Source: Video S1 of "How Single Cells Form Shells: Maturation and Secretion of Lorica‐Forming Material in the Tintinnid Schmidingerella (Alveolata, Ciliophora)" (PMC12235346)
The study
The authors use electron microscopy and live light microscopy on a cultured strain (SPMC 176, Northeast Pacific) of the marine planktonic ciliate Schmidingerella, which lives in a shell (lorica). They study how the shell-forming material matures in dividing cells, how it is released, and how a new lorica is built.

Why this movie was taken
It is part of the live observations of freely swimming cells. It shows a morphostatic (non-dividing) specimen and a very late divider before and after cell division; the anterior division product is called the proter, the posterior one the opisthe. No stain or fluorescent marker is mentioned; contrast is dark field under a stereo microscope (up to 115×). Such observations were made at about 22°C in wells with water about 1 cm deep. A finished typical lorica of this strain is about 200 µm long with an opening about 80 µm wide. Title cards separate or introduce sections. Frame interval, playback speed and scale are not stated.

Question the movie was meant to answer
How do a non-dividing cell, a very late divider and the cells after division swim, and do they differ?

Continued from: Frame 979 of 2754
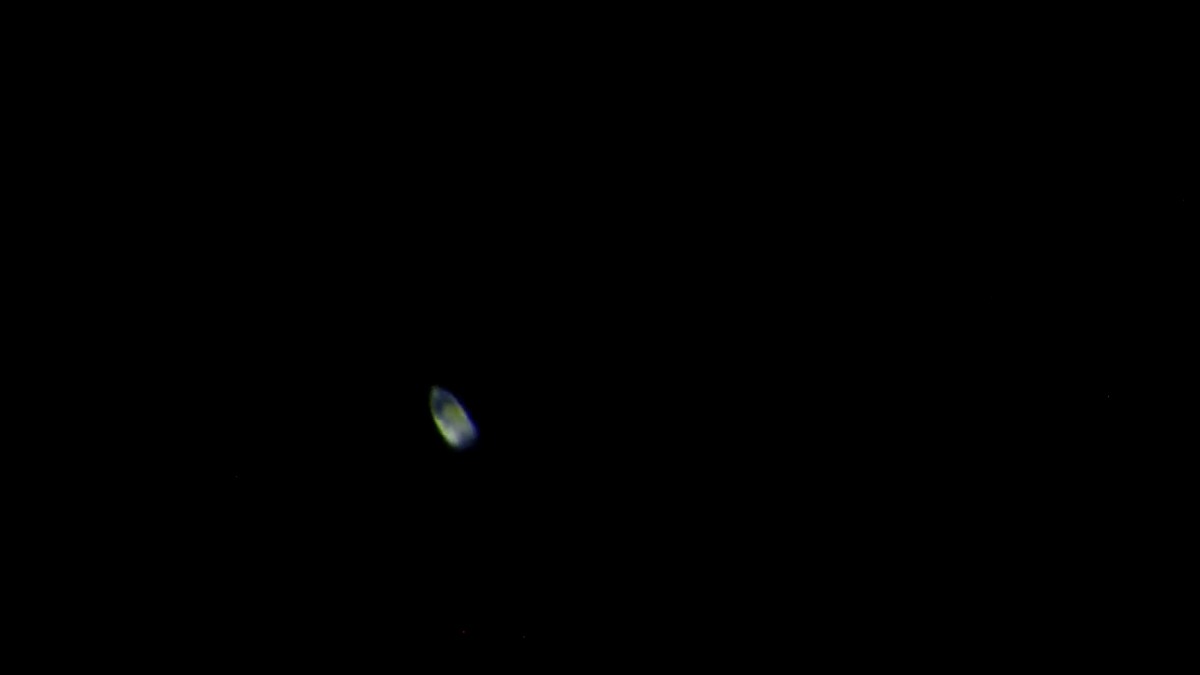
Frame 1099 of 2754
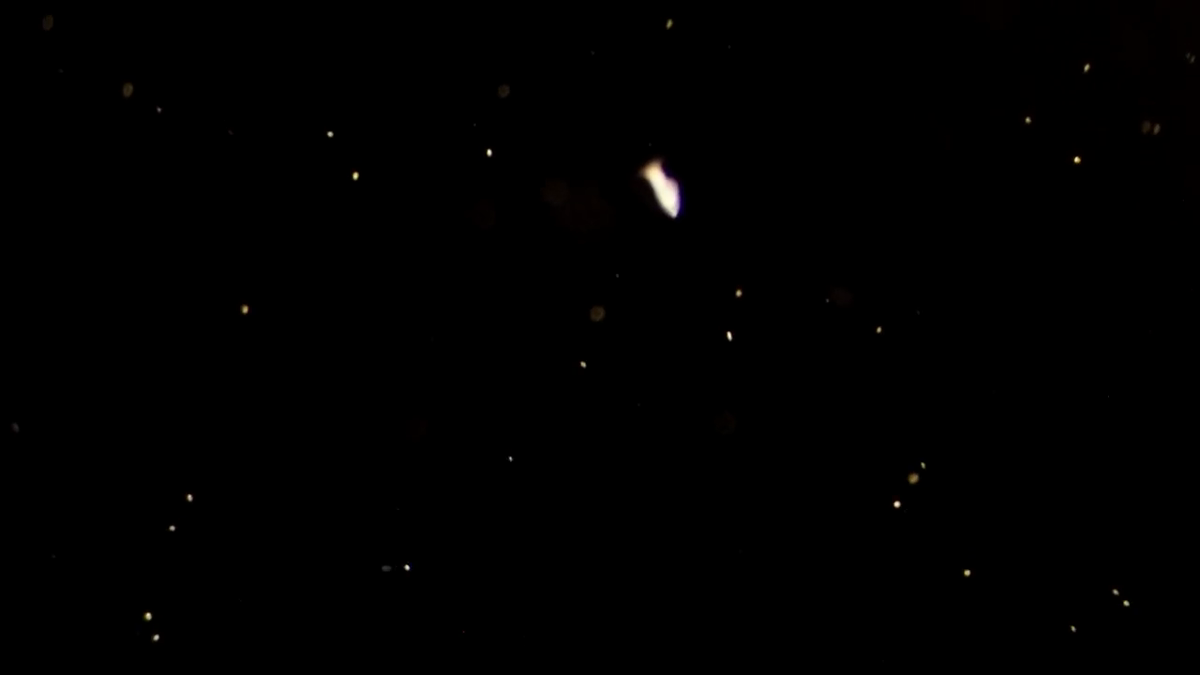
The very late divider turns once more through an end-on view and then runs off. Within 20 frames, its lorica swings to face nearly the opposite way while shifting less than one shell length. Over the next 20, the membranelles carry it opening-first for about three shell lengths with little change of axis. Quick end-on turns followed by straight-looking runs also marked the earlier loops, as expected when a tilted circle or low-pitch helix is seen obliquely. This sequence therefore fits the same steady turning torque and does not require a separate change in ciliary beat, although one cannot be excluded.

A new title announces movement just before and after division, and the specimen that follows has a different outline. Its pointed end is probably the posterior of the lorica. At the other end, an uneven, flared mass sits beyond a notch, probably the proter with its membranelles bulging out of the opening. A single extended cell could look similar, and glare hides any furrow. Scattered particles, perhaps food cells, now offer a reference for its motion, though the magnification may differ.

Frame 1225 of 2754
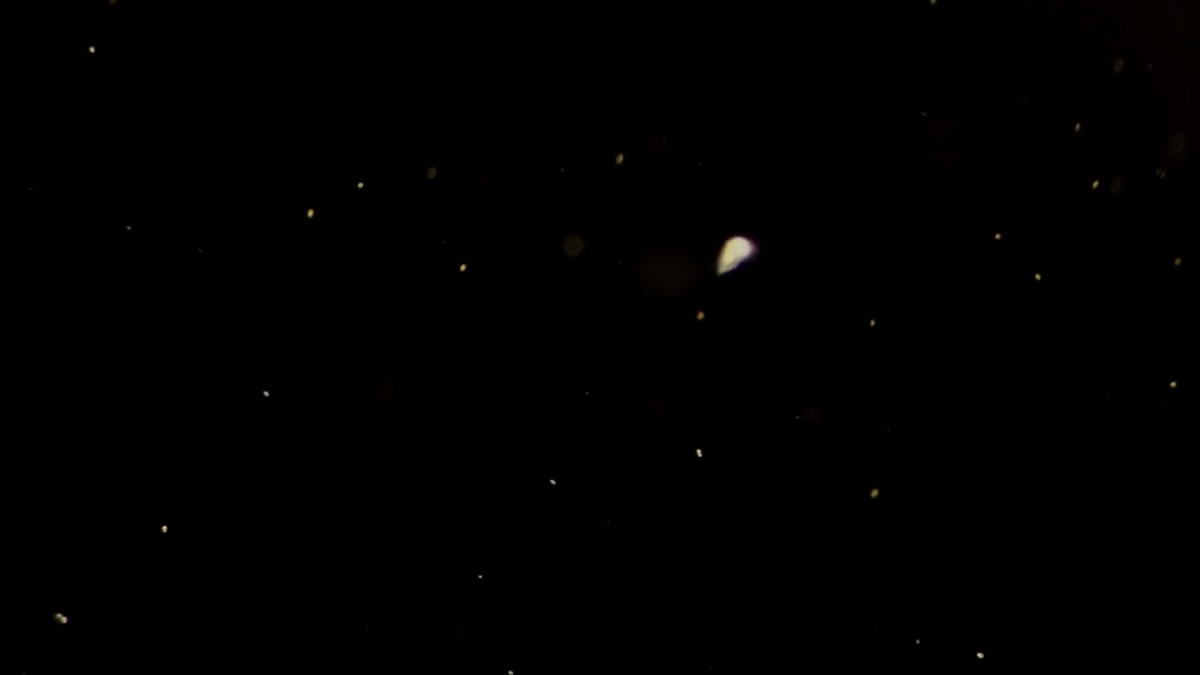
The late divider keeps turning over as one unit, with a lobe at the lorica opening that is probably the proter, still attached. When the shell lies side-on, a constriction separates this lobe from the lorica. In the clearest view, a hollow, pointed posterior encloses a second elongated dense mass, probably the opisthe. This strengthens the earlier reading, though the furrow itself is unresolved. A small projection beside the opening appears twice; it could be the lorica rim or membranelles pushed to one side.

The opening faces one way, then nearly the opposite way, then swings back, so the shell changes heading repeatedly, at times through end-on views. Measured against a nearby sharp particle, it ends only about 1.5 specimen lengths from its start, and its largest sampled advance comes last, opening-first. Particles at other depths drift differently, so this is approximate. In the final tapered view the lobe is no longer distinct, but foreshortening could hide it and no free proter is visible, so I cannot call this separation.

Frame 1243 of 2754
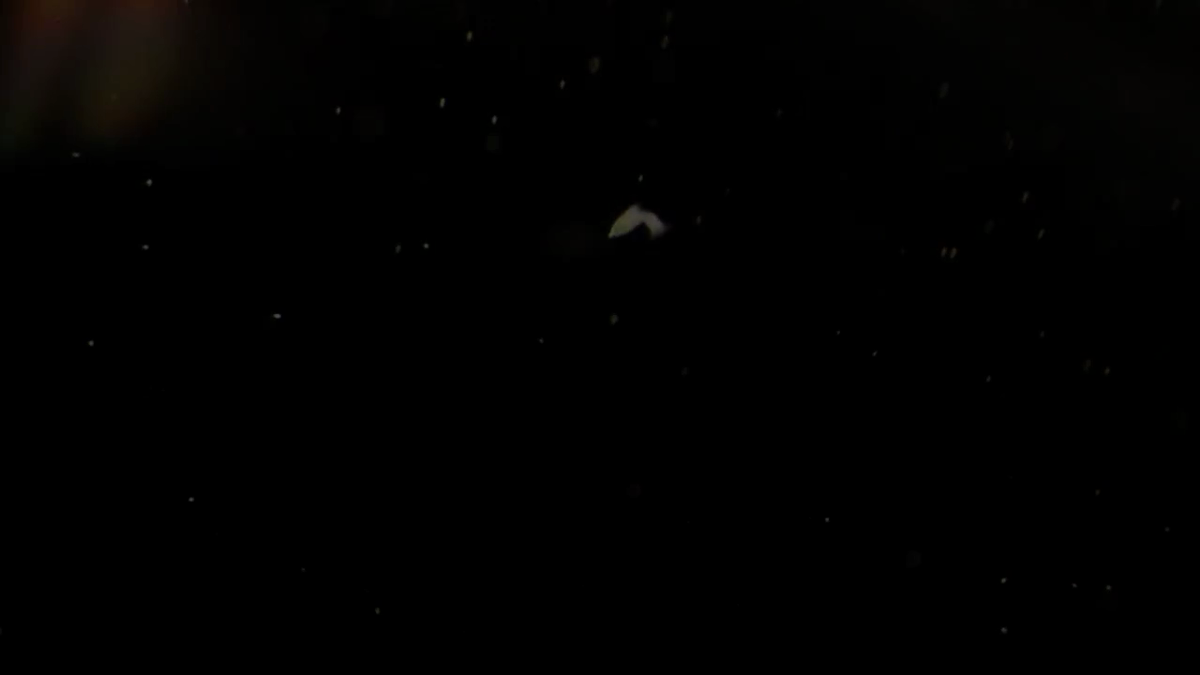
The proter still appears joined to the shell just before this sequence ends: its lobe reappears at the lorica opening, bent to one side. This supports foreshortening, rather than separation, as the reason it was indistinct in the tapered view.

After a fade to black, a specimen with the same two-part form appears among differently arranged particles, so it may be a later moment or another individual. Its lorica tapers to a pointed posterior, while the lobe at the other end bends away at nearly a right angle, leaving a deep notch. The lobe is probably the proter, hinged on a narrow remaining connection to the opisthe, though the bridge itself is not resolved. If both membranelle rings are beating, a proter bent this far would pull across the lorica axis and exert a turning torque, which could explain the divider's repeated reversals. That is still a guess, and no free proter is visible. The dimness comes from the fade, not the cell.

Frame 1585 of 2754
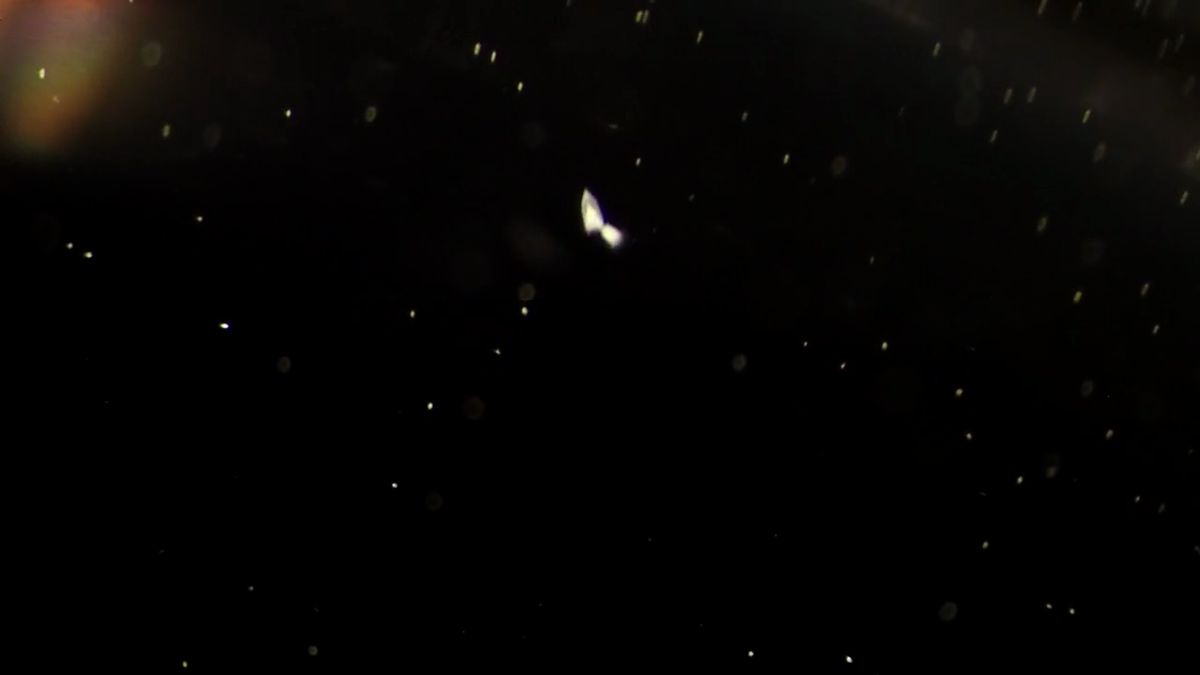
The very late divider now tumbles almost on the spot, as expected if two membranelle rings pull in different directions and turn the pair instead of driving it forward. Against nearby particles that barely shift, the pair stays within about one specimen length of its starting place, while earlier dividers looped over several lorica lengths. The turning mostly has one sense: the pointed lorica end comes round in about 85 frames, twice in succession, through views that become nearly end-on. It then swings partly back and returns, and from about frame 1490 makes another full turn in the original sense.

The proter is still attached. Its angle to the lorica varies from acute, through about a right angle, to nearly straight, where a sharp waist separates it from the lorica. This strengthens the idea of a narrow, flexible bridge between the daughters, although viewing angle contributes to the apparent bend. At first the proter mostly bends toward the side leading the turn; from about frame 1470 it mostly bends toward the trailing side, yet the pair soon resumes the same sense of turning. The proter's sideways pull is therefore unlikely to set the direction alone. Such pulling might help break the bridge, but no separation is visible.

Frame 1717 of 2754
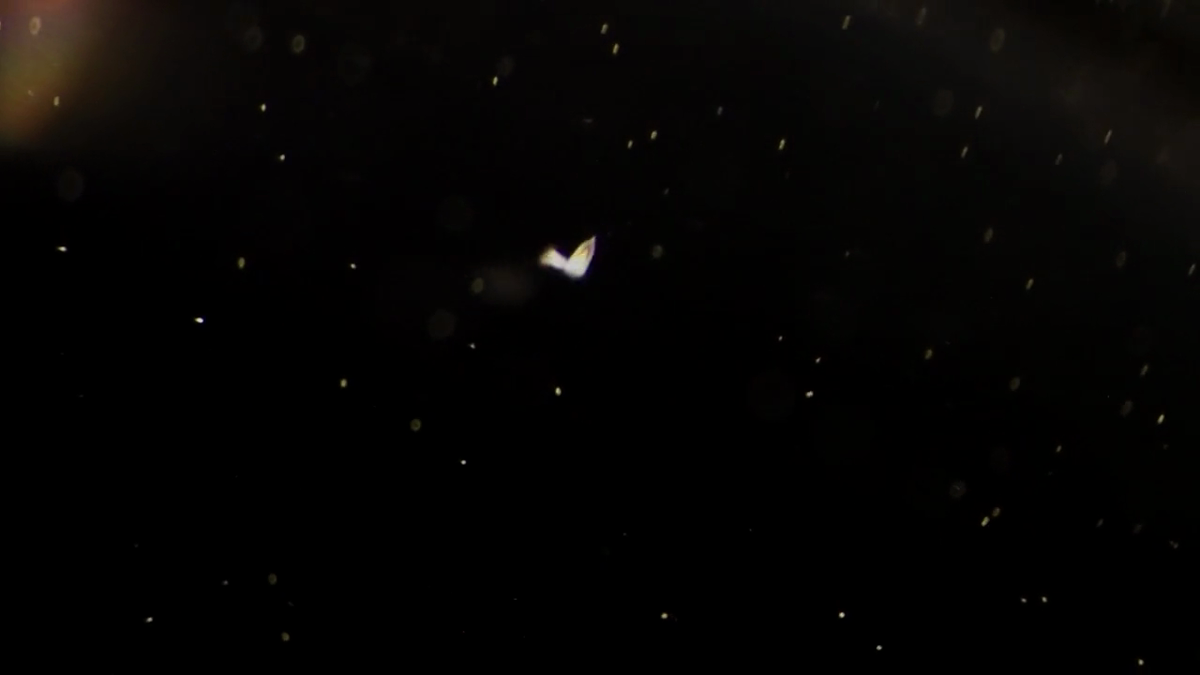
The joined pair continues to spin in one rotational sense, so the two daughters' combined thrust produces fairly steady rotation and little travel. The lorica's point comes round to its starting direction after about 105 frames and carries on, with the intermediate directions appearing in order. The lorica stays mostly side-on and the pair sharp, so the turn lies largely across the line of sight. Against nearby particles, the pair strays about one specimen length, which fits the poor progress seen earlier.

The proter stays joined, several times appearing as a rounded knob on a sharp waist, so the bridge is probably narrow. In most views it bends toward the side that trails the turn. If it were pulling away from the lorica, it should drive the opposite rotation, which again argues against its sideways thrust alone turning the pair. The opisthe may drive the spin while the proter drags behind. In the last views, the proter bends to the leading side, through swinging or a roll of the pair, while the rotation keeps its sense. No separation is visible.

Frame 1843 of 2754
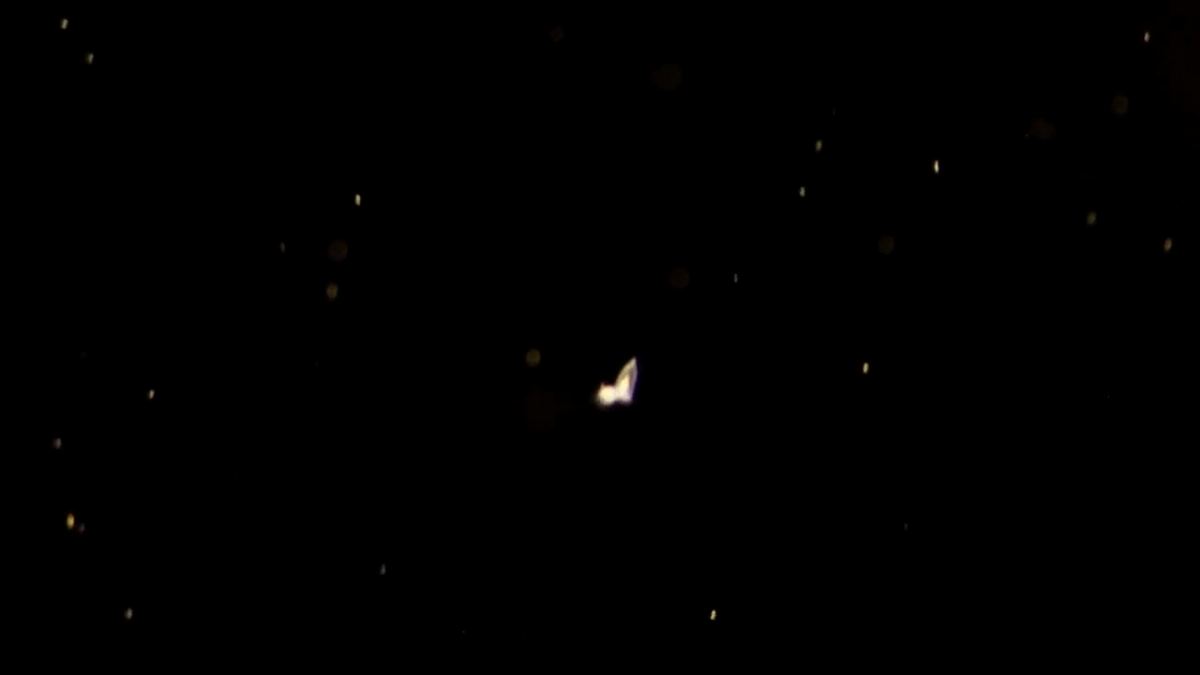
The joined pair now makes real headway, so its two membranelle sets can still move it along a course as well as spin it. The footage fades to black first, so this is a new take, perhaps a later moment or another pair. Against drifting in-focus particles it gains roughly four to five specimen lengths over the last 105 frames, mostly in the direction the lorica opening faces. The pointed end sways only about 90°, always trailing.

The proter projects alternately to one side and the other, changing side about every 25 frames, with nearly straight or single-bodied views between. A bent pair rolling about its direction of travel would look like this, following a helical path; active bending at the bridge could add to it. The earlier spin is less likely to be the same motion seen along its axis, because there the lorica lay mostly side-on and the pair stayed in focus for hundreds of frames without leaving its depth. The pair probably alternates between turning in place and travelling.

The proter ends as a rounded knob beside the opening, apparently still attached.

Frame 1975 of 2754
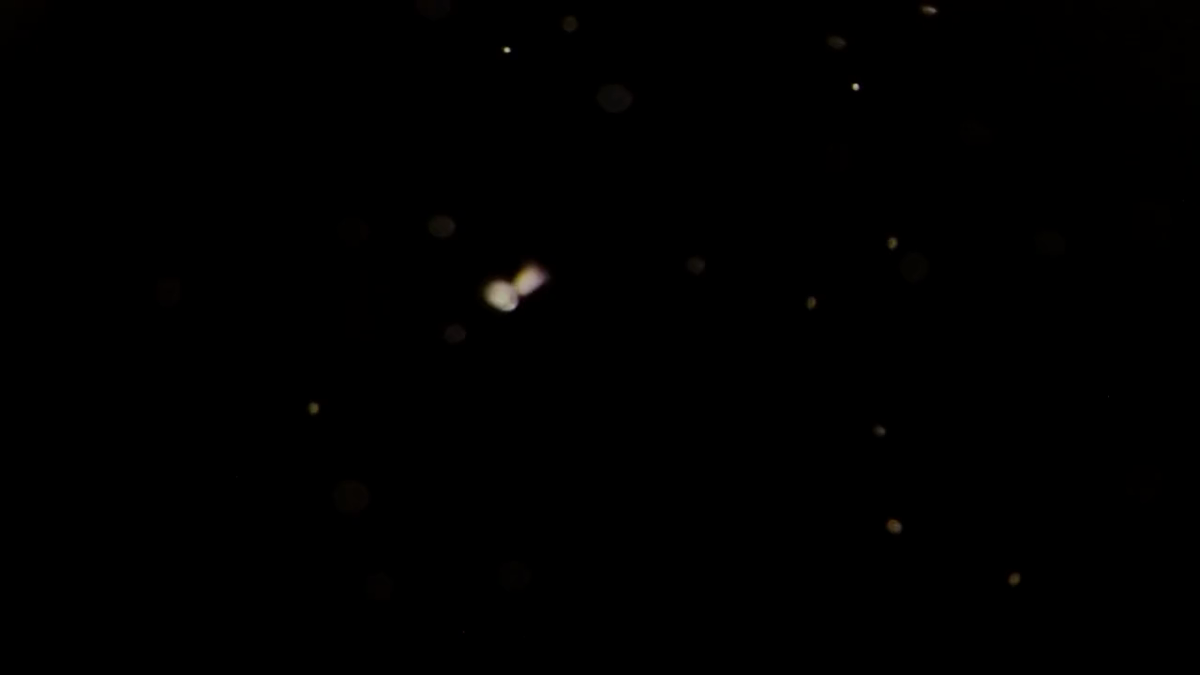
The daughters remain joined, but the proter now stands clear of the lorica opening on a strikingly thin waist, as expected if only a slender bridge still holds it. In Schmidingerella very late dividers, fixed cells show that a dorsal cytoplasmic bond is the last connection (PMC11853588). In the clearest side views the proter widens away from that waist to a broad free end, probably its membranelle zone facing outward, so the rounded knob of earlier views was probably this cone seen foreshortened. The opisthe stays in the pointed parental shell.

The pair has mostly returned to reorienting in place. The proter points different ways in successive views while the lorica passes from side-on to nearly end-on and back, yet against nearby particles the pair stays within about two specimen lengths until it moves off near the end of this take. Headway therefore seems intermittent, although motion in depth is hidden. Two outward-pulling membranelle sets set at an angle would partly oppose each other and could strain the bridge, but that is a guess.

A fade to black precedes the latest view, which may be a later moment. It shows a pair out of focus, still touching, and no separation is visible.

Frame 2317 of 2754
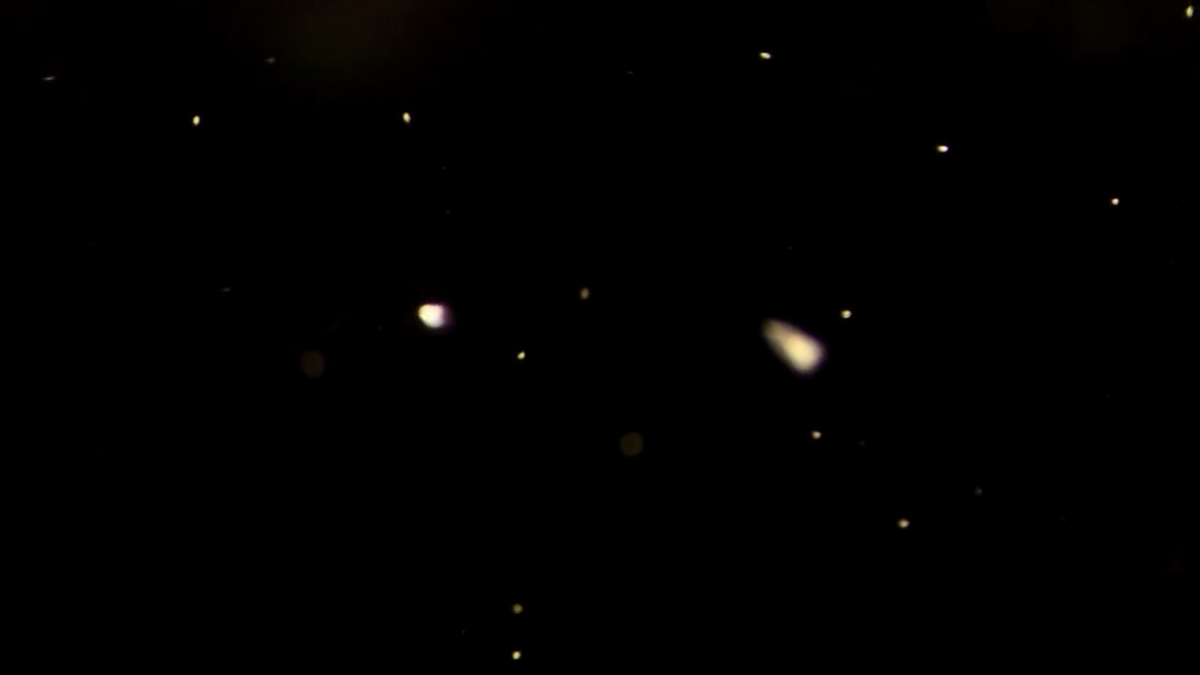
Division is completed here: the last bond between the daughters gives way, and they become two independent swimmers. The proter is first still attached and swings at the lorica opening. By frame 2146 a dark gap separates it from the shell, with its narrow posterior pointing back toward the opisthe and its broad, uneven end, probably the membranelles, facing away. Over the next 30 frames the gap reaches roughly 0.4 lorica length, then closes until the two overlap or touch again near frames 2181–2191. A fine strand, too thin to scatter visibly, could have tethered them through these swings; fixed very late dividers are joined only by a dorsal cytoplasmic bond (PMC11853588). Free cells close together would look similar. From 2196 they part for good, and they end about six lorica lengths from each other.

The outward-facing broad end supports the idea that the membranelles pulled on the bond, though a pull cannot be shown to have broken it. The opisthe keeps the parental lorica, tapering back from the opening as a non-divider does, and now swims away with the broad end leading; its blur reflects a different depth. It travels several lorica lengths after separating, whereas the joined pair often turned in place.

The proter also moves, with no lorica visible around it. It probably still carries its shell-forming material, but no secretion is visible at this resolution.

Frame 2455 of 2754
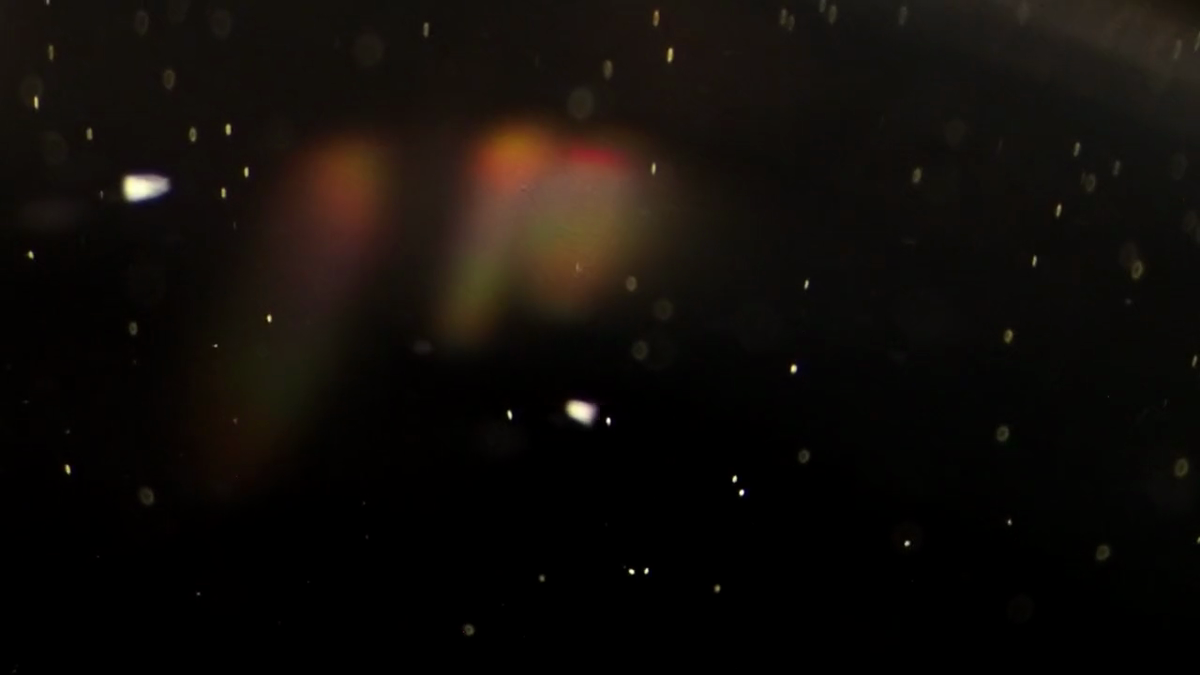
The two daughters now swim independently, each under its own membranelles. The opisthe has recovered a non-divider's style of travel: its lorica opening swings through a wide angle, yet it holds one general course and gains about five lorica lengths on a nearby particle in 115 frames. With one daughter in the shell instead of two joined ones, the conflicting thrust is probably gone, which supports the idea that the pairing caused the turning in place.

The proter gains roughly four lorica lengths, so losing the shell does not stop it from swimming. Its short, naked cone changes apparent orientation widely, and its broad end sometimes looks notched, probably the membranelle-ringed peristome. The daughters stay about five to seven lorica lengths apart and move in similar directions. Local flow could contribute, because the reference particles lie at uncertain depths.

The latest view, with different lighting and particles, probably starts a new sequence, perhaps at lower magnification. Its two cells could be the same daughters, but I cannot identify them or see a new lorica.

